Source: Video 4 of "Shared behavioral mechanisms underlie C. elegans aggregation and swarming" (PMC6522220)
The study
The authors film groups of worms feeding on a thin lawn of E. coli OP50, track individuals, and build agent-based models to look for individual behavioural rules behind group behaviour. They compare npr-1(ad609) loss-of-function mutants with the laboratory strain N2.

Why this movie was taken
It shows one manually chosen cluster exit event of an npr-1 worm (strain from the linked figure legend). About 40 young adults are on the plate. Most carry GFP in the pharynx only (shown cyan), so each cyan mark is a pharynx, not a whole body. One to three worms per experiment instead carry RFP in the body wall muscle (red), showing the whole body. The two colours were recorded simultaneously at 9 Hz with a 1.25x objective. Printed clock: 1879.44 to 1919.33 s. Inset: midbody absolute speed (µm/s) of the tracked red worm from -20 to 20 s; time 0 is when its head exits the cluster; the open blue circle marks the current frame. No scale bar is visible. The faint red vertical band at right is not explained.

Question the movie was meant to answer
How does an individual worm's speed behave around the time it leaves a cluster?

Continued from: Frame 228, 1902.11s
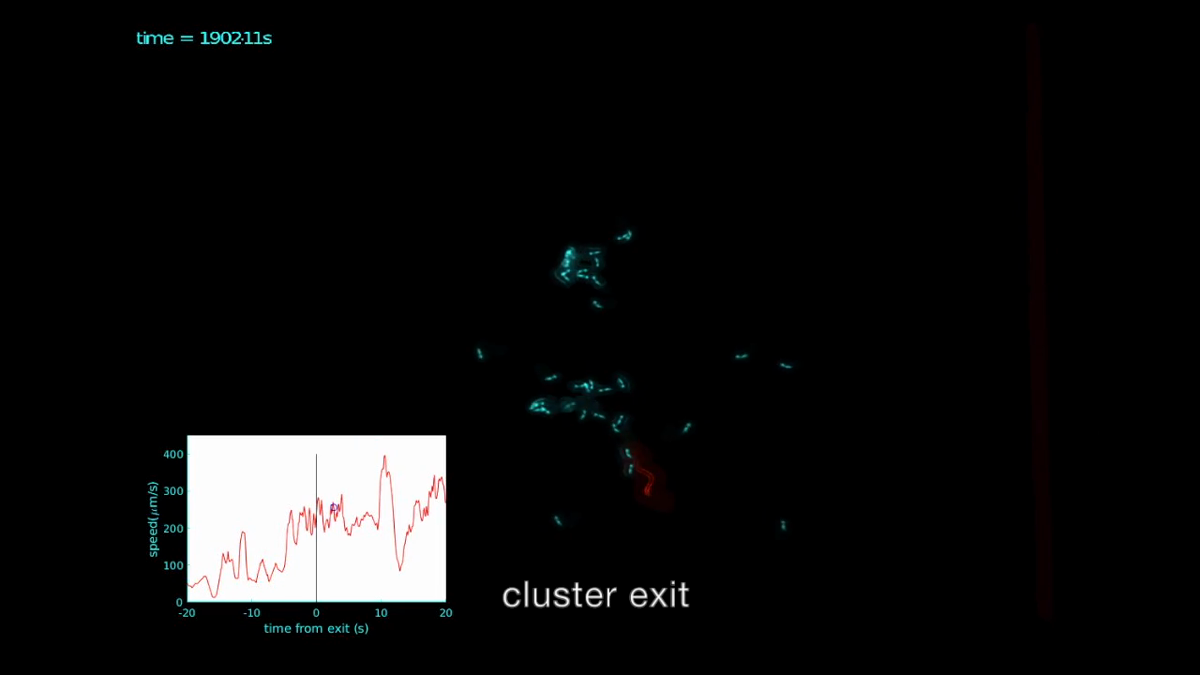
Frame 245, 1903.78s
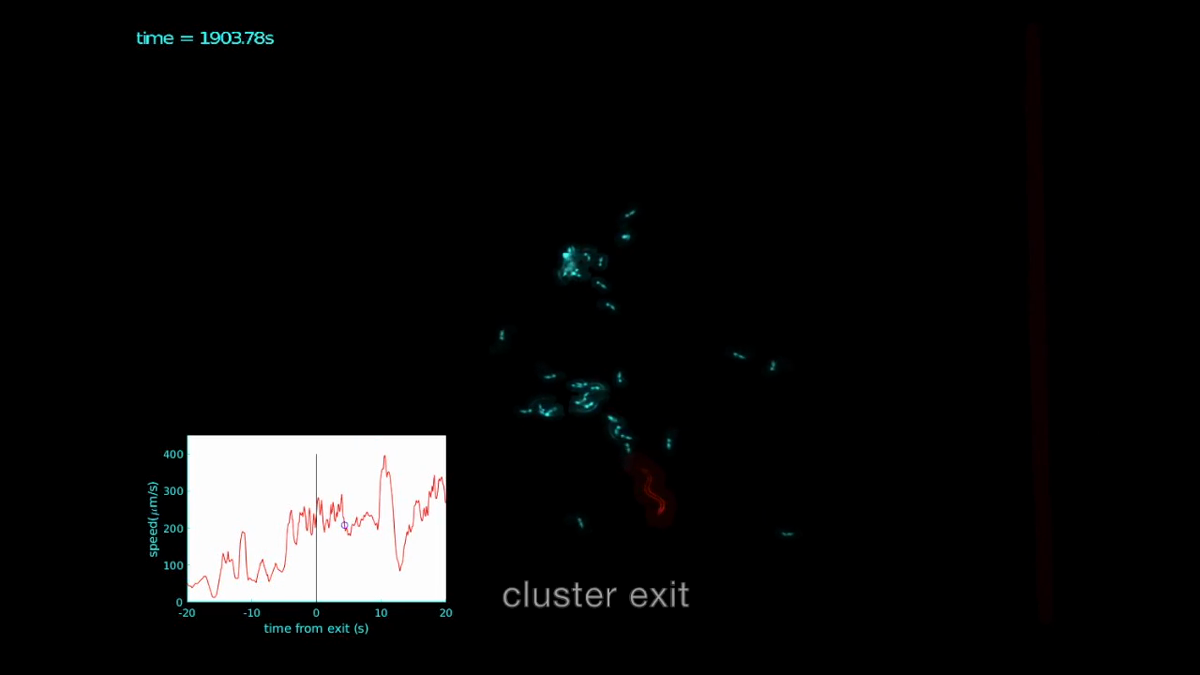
The RFP-muscle worm completes most of its separation, leaving by its own run and by its neighbours pulling back. It advances roughly a third of a body length, and its single sharp bend becomes a regular row of alternating bends, the posture of unobstructed forward crawling. The two pharynges beside its rear half retreat toward the group, probably because those worms reverse, so my note that they stay in place no longer holds. They bunch with others just behind its tail, so a last contact is possible.

Midbody speed briefly peaks near 290 µm/s, then drops to about 205 with the body nearly free. Shedding contact therefore does not produce lasting acceleration, and the pre-exit switch remains the main change.

The retreating worms reach the same edge but do not continue, which again suggests differing individual states. Meanwhile the centre of the lower group tightens into a compact knot, one of the upper cluster's projecting pair moves away, and a solitary worm turns near the exiting one's path.

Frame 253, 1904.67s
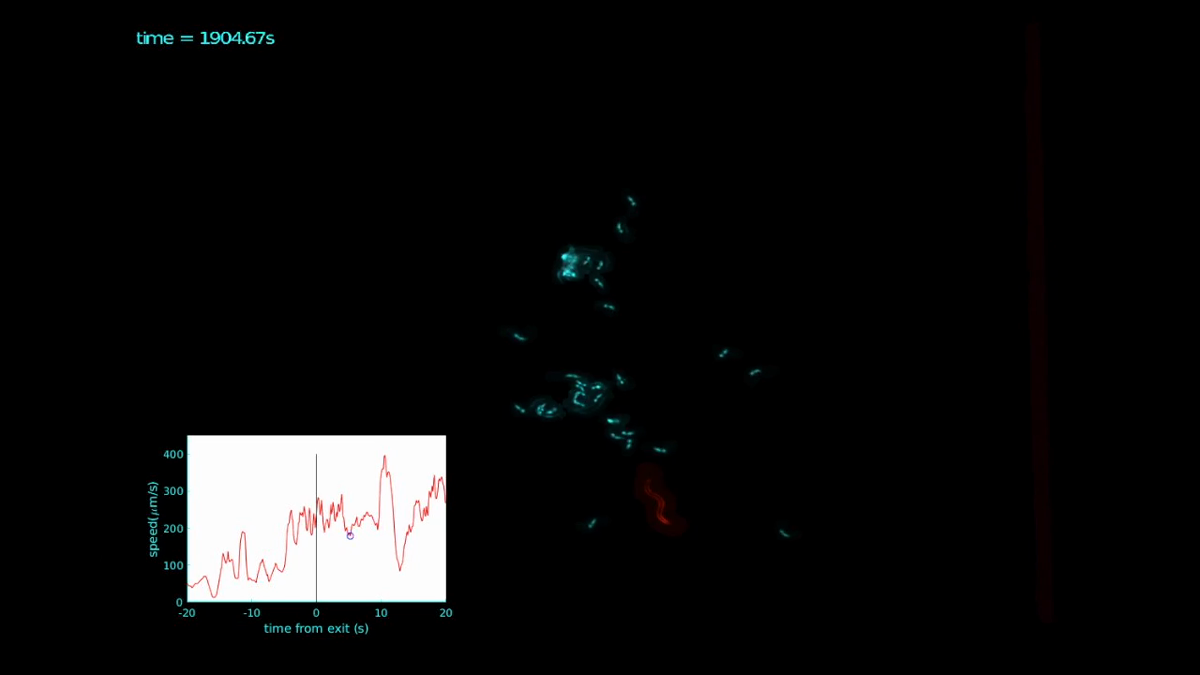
The RFP-muscle worm opens a gap behind its tail and keeps running on open lawn, with its row of alternating bends intact as it advances roughly a fifth of its length. The last contact I thought possible has probably ended, although neighbours' unmarked bodies could still bridge the gap. Midbody speed eases from about 205 to 180 µm/s, below its peaks near exit but well above most of its slow phase in the group. Separation again brings no immediate acceleration; a modest slowing could reflect the body wave or a new cue, and neither requires a return to the slow state.

The solitary worm that turned nearby now steers across the wake toward the group. The heads left at the edge spread and swing sideways instead of following. Other loners on both sides cover similar distances, so the exiting worm still moves at about their pace.

The lower group's central knot, which I described as tightening, opens into a looser ring, so that compaction was transient.

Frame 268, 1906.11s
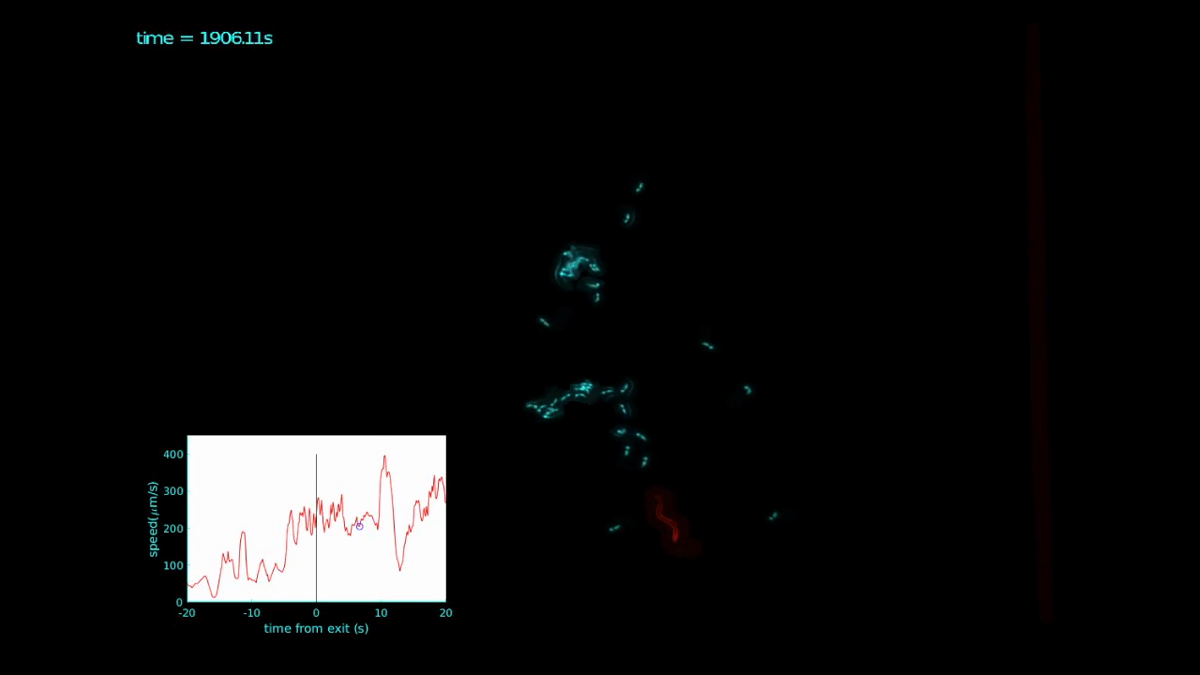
The RFP-muscle worm settles into steady crawling on open lawn, advancing about a third of its length with its alternating bends preserved and the gap behind its tail still open. Midbody speed rises from about 180 to 230 µm/s, then eases to about 205, a narrower range than the swings around exit. Fewer bumps against neighbours probably contribute. The fast state thus outlasts visible contact, and since most loners cover similar distances, separation has not pushed this worm beyond their pace.

The group it left keeps reshaping without dispersing. The ring in the lower group flattens and joins the left knot in a continuous band of paired pharynges, probably worms crawling side by side. The solitary worm that crossed the wake joins the loose edge group, then turns its head outward.

At the upper cluster, the pharynx I described as separating moves back toward the lower rim, so that departure was probably only an excursion. Outward movement alone, unlike the sustained run here, does not guarantee exit.

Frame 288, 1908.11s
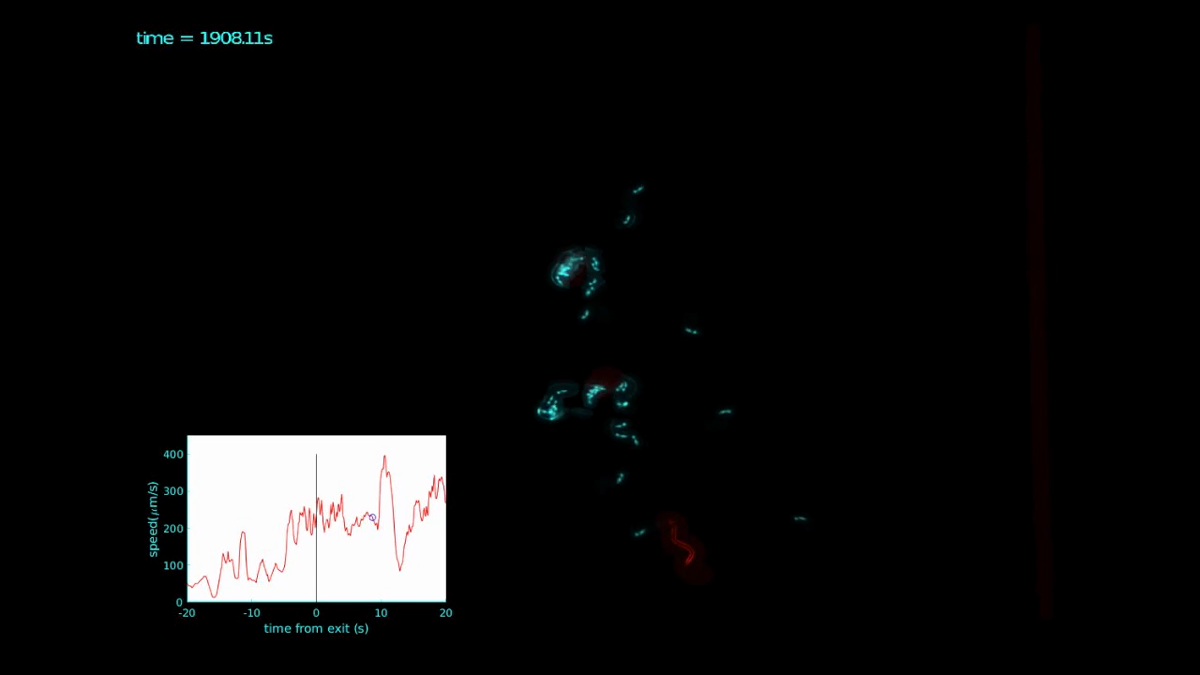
The RFP-muscle worm holds its fast run on open lawn, advancing about half its length with alternating bends. Midbody speed rises from about 205 to 245 µm/s and eases to about 230, still within its pre-exit range. Steady output well clear of neighbours fits a lasting locomotor state better than a brief response to crossing the edge.

Behind it, the edge worms diverge: three pharynges draw back toward the group while the outermost moves out and opens a gap. That outermost worm is the loner that crossed the wake and had only just reached the edge, so it is passing through rather than making a second exit, and a brief meeting with the group did not hold it. The continuous band I described splits into left and middle knots, so that link was short-lived.

A loner reaches the upper cluster's lower rim, and another nears the exiting worm's rear flank.

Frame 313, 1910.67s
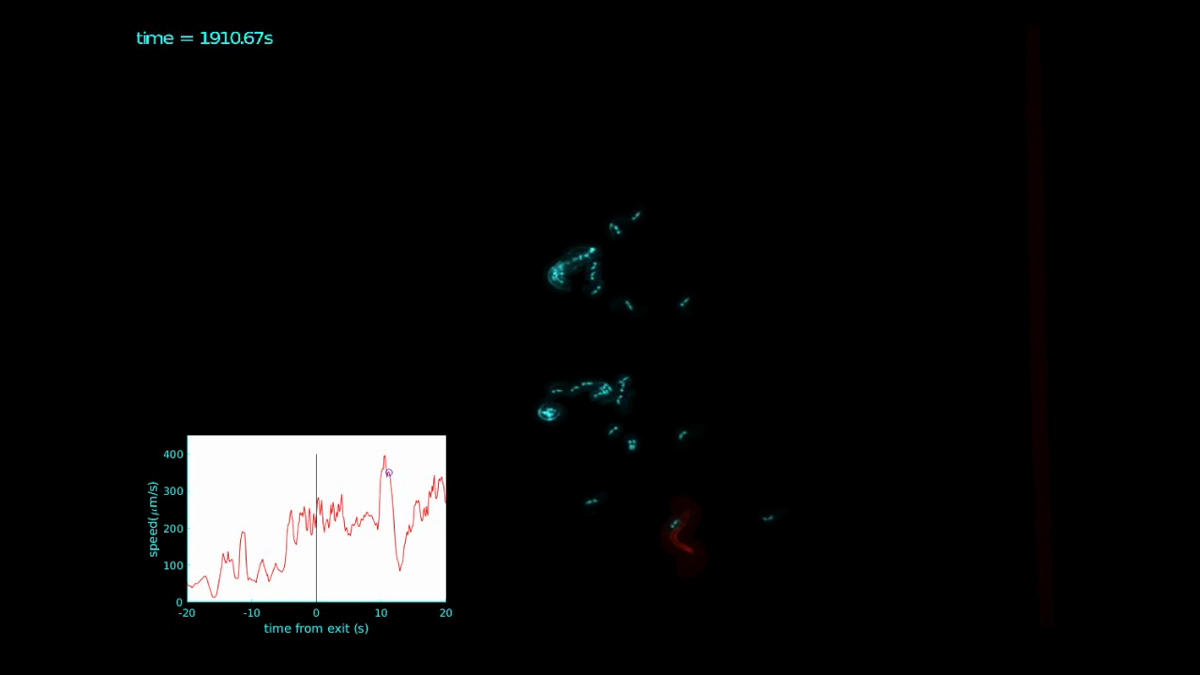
The RFP-muscle worm ends its outward run with a fast reversal. It first advances with its bends intact at about 200 µm/s; then midbody speed leaps to about 395 µm/s around 10.5 s after exit, now about 350, as the body backs up by roughly a third of its length so far, rear end first, toward the group. Because the plotted speed is unsigned, its tallest peak so far reflects backing rather than faster exploration.

A loner's head meets the rear around the time the reversal starts and then overlaps the flank as the worm backs past it. Contact could contribute, but in other work activating a worm's posterior touch neurons drives it forward (PMC8827482). A cue at the head, perhaps oxygen or food change, or a spontaneous reversal is equally possible. From other work, reversals can return aggregating worms to neighbours.

Behind it, the loner that passed the edge worms keeps moving away over open lawn, now about a body length or more from them, while the left and middle knots reconnect through a file of pharynges.

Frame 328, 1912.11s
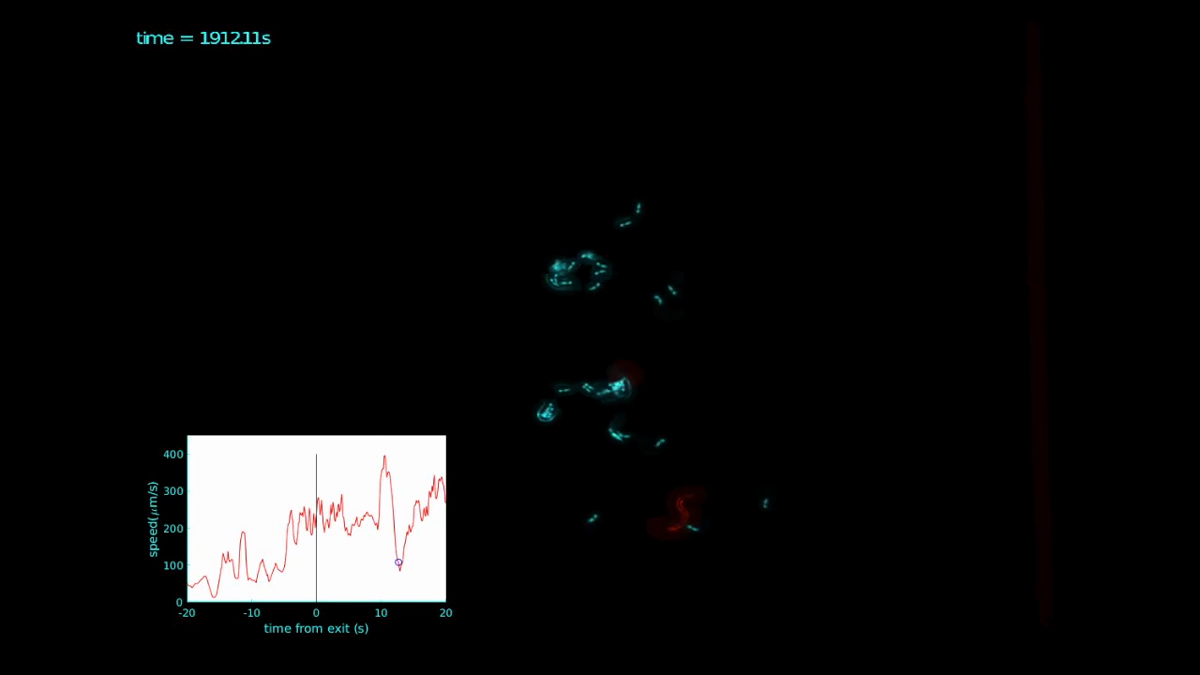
The RFP-muscle worm ends its reversal and begins to reorient. Midbody speed falls from about 350 to 105 µm/s while the body first backs up by a further third or more of its length, then its leading end, probably the head, swings across to the other side in a deepening bend. In other work, long reversals are often followed by a turn of more than 90° as the head bends sharply and forward crawling resumes (PMC3614513). The command for backing is probably giving way to forward crawling, so low speed here marks a change of direction, not a return to the slow state in the group.

The loner's pharynx crosses from one flank to the other as the RFP worm slows, so contact persists and may contribute to the braking or the bend.

The loner that passed the edge worms stays out on open lawn, while a different solitary worm, arriving from the other side, approaches those edge worms and two of their heads come together. The upper cluster opens into a ring as a nearby pair of loners approach each other.

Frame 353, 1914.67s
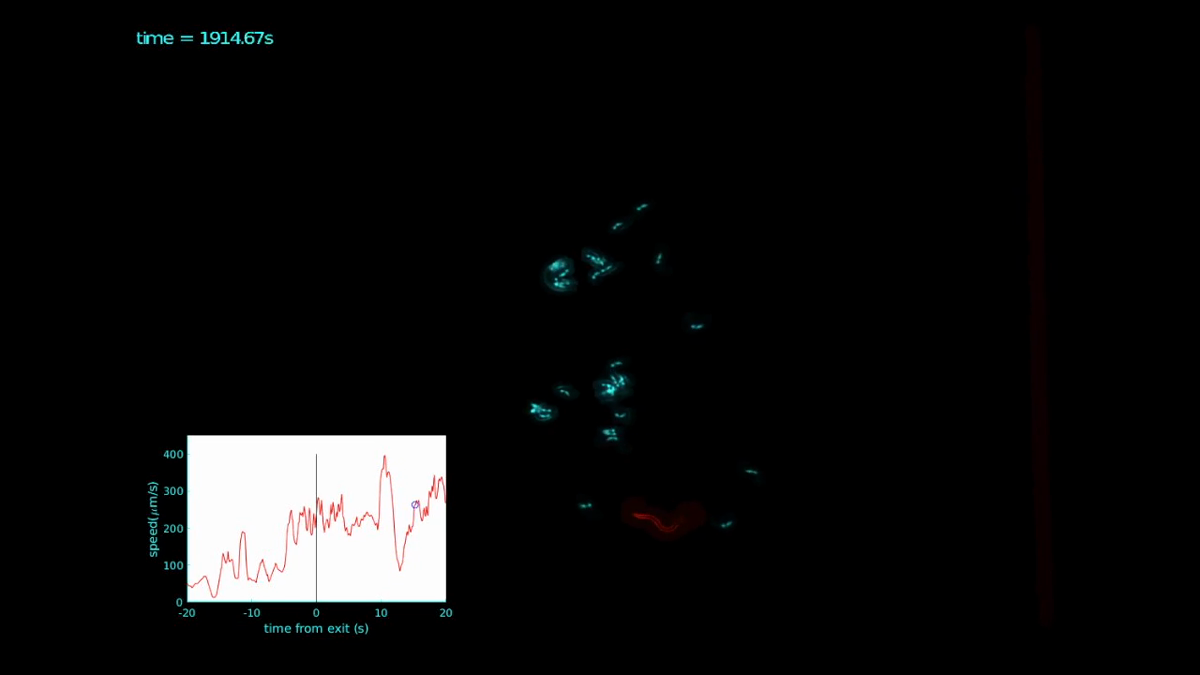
The RFP-muscle worm completes its change of course and returns to fast, probably forward crawling. Midbody speed bottoms out near 85 µm/s about 13 s after exit, reaches about 200 within a second or so, hesitates, then climbs to about 265. Its deep bend unrolls into a shallow wave as the leading end, probably the head, reaches sideways, roughly across the outward run. Reversal, turn and renewed run fit the usual *C. elegans* reorientation sequence; the quick recovery supports the low speed being a transition rather than the slow state seen in the group.

The loner beside it moves off as the speed recovers, so release from contact may help, but the new body wave alone could explain the acceleration.

The upper cluster's ring splits into two knots, while the lower group's file draws into a compact central knot. The solitary worm that approached the edge worms now joins them, so the lower group gains a member from open lawn, while the loner that had passed by earlier stays out ahead of the RFP worm. The paired loners separate.

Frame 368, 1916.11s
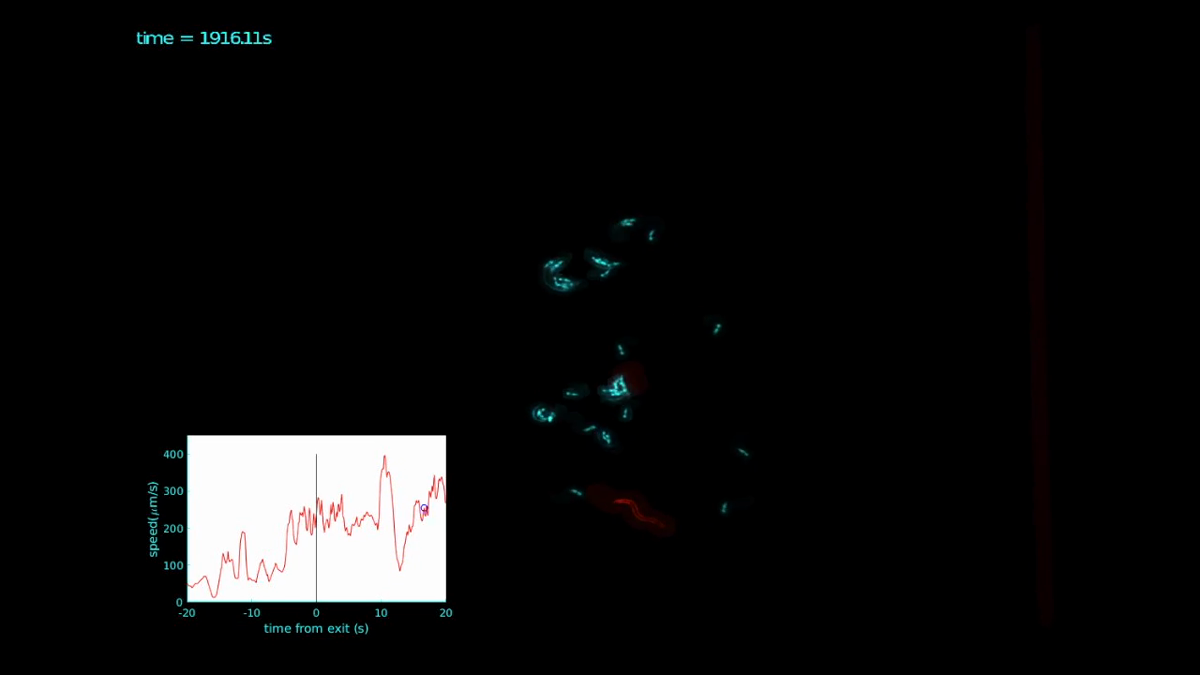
The RFP-muscle worm sustains its new run, now angling back toward the group's side of the lawn. It advances roughly a third of its length with the same end leading and the rest of the body following its path, which supports forward crawling after the turn. Midbody speed dips from about 265 to 220 µm/s and returns to about 250, again the pre-exit range. The fast state has thus outlasted a reversal and a change of heading, so speed and direction seem to be controlled separately. The new course could lead back to neighbours, but one turn cannot show that it is steered toward them.

The loner ahead, the same worm that had brushed past the edge group, swings its head and shifts as the RFP worm's leading end nears; contact is possible but not resolved.

Near the upper cluster, one of the pair of loners that separated approaches two other worms just outside the cluster, while one of the cluster's knots opens into a C. In the lower group, the bottom knot spreads as one pharynx moves off.

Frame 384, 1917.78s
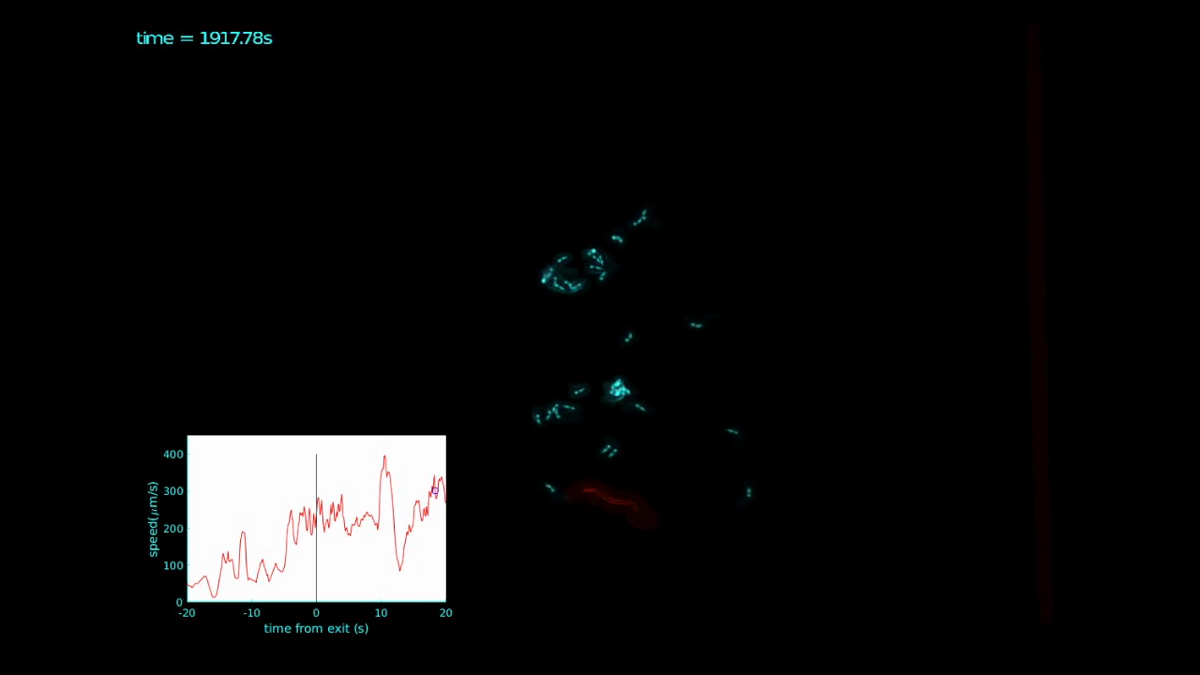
The RFP-muscle worm accelerates on open lawn without neighbours' pharynges crowding its body. Midbody speed dips to about 235 µm/s, then climbs to about 300, with a brief peak near 340. The same end leads as it advances about half its length, so this is probably its fastest forward crawling so far; the higher peak was a reversal. Late acceleration fits a rebound after reorienting, though a local cue is possible. It now passes along the lower group's outer side rather than entering it, which weakens the idea that its turn was steered back toward neighbours.

The loner ahead keeps just in front at a similar pace, either crawling off or backing away; its unmarked body may still touch the RFP worm.

The pharynx that left the bottom knot joins the left knot as that knot opens into a row, so this was an exchange between subgroups. Of the three worms now gathered outside the upper cluster, one heads toward it.

